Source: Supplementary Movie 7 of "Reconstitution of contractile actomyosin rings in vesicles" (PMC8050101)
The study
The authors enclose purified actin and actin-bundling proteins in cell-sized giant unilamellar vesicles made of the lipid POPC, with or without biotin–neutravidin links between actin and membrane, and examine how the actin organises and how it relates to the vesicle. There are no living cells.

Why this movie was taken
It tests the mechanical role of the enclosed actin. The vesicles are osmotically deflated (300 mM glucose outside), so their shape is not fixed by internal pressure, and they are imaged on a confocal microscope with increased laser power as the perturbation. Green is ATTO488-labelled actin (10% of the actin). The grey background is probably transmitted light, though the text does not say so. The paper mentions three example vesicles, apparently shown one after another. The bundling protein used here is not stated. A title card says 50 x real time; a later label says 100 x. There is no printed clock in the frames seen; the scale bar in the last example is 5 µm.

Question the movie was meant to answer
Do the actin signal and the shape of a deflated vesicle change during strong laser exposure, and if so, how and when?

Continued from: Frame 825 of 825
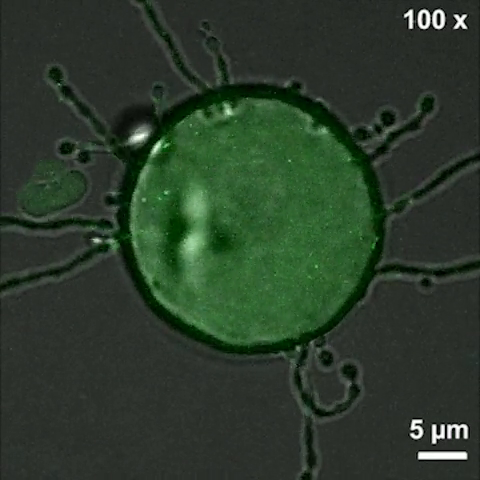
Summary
Crosslinked actin bundles and a lipid membrane shape each other in these vesicles. Deflation leaves spare membrane, which stiff bundles probably hold in corners, dents and protrusions. With no clock and 50–200× playback, I give times as frames. In the first vesicle (77–269), dents and corners smooth while bundles thin; it is nearly round by 133–141, and resolvable bundles are gone by about 210. The second (351–501) loses most of its cables by 365–377, then its fold opens, its section grows by at least half, and a bud merges back (391–403); it stays floppy, with a changing waist. A slower clip (505–621) replays that collapse, enlarged by a quarter under an unchanged scale bar. The third (703–825) keeps its tent-like shape through much bundle loss, rounds by 779 as its section shrinks by about a quarter from its start, and retains long membrane tubes. Actin signal persists as diffuse haze and no bundles reform. The haze dims far less than bundle contrast in the first and third vesicles, so the network probably disassembles, with some bleaching, most evident in the second vesicle.

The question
Yes: both actin and shape change in all three vesicles, but the movie only partly shows why. Bundles give way to haze, and deflated shapes relax with or after network weakening. The first yields among surviving bundles (115–141), the second mainly after most cables have gone (379–389; 523–551), and the third as remaining bundles fail (755–779). Final shapes differ: nearly round in the first and third (269, 825), floppy in the second (493). This supports a load-bearing scaffold. The movie has no actin-free or unexposed vesicles, and one focal plane may hide bundles or membrane. Other work narrows the cause: light-excited fluorophores generate reactive oxygen species that sever and dissolve actin, not merely bleach it (PMC11957145), and prolonged light restored round shape in fascin–actin vesicles but left actin-free ones unchanged (PMC7680900). Lipid oxidation or water movement could still contribute here.

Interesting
Membrane tubes lengthen and persist as their actin fades (741–825), some becoming beaded; one at the lowest corner advances about 5 µm with little actin (749–755). They may store spare area and let the third body round up. The persistence is clear; the storage role is moderately likely. Three-dimensional imaging with a membrane dye could measure tube and body area, with actin-free vesicles exposed to the same light.

The small round vesicle beside the first keeps its actin rim, dimmed early but then steady, after the large vesicle's lumenal bundles vanish (175–269), while other neighbours lose theirs (133–153). Membrane-linked or denser actin may resist damage, but local dose or focus could differ, so confidence is low. Matched vesicles with and without biotin–neutravidin links, under equal dose, would test this.

The second vesicle's bud sits beside the body, then merges through a widening neck (391–403; replayed at 569–621). A closed neck may have reopened as membrane tension or curvature changed, though fusion of a separate compartment remains possible; confidence is moderate. Bleaching a lumenal dye in the body beforehand would show whether bud and body were connected.

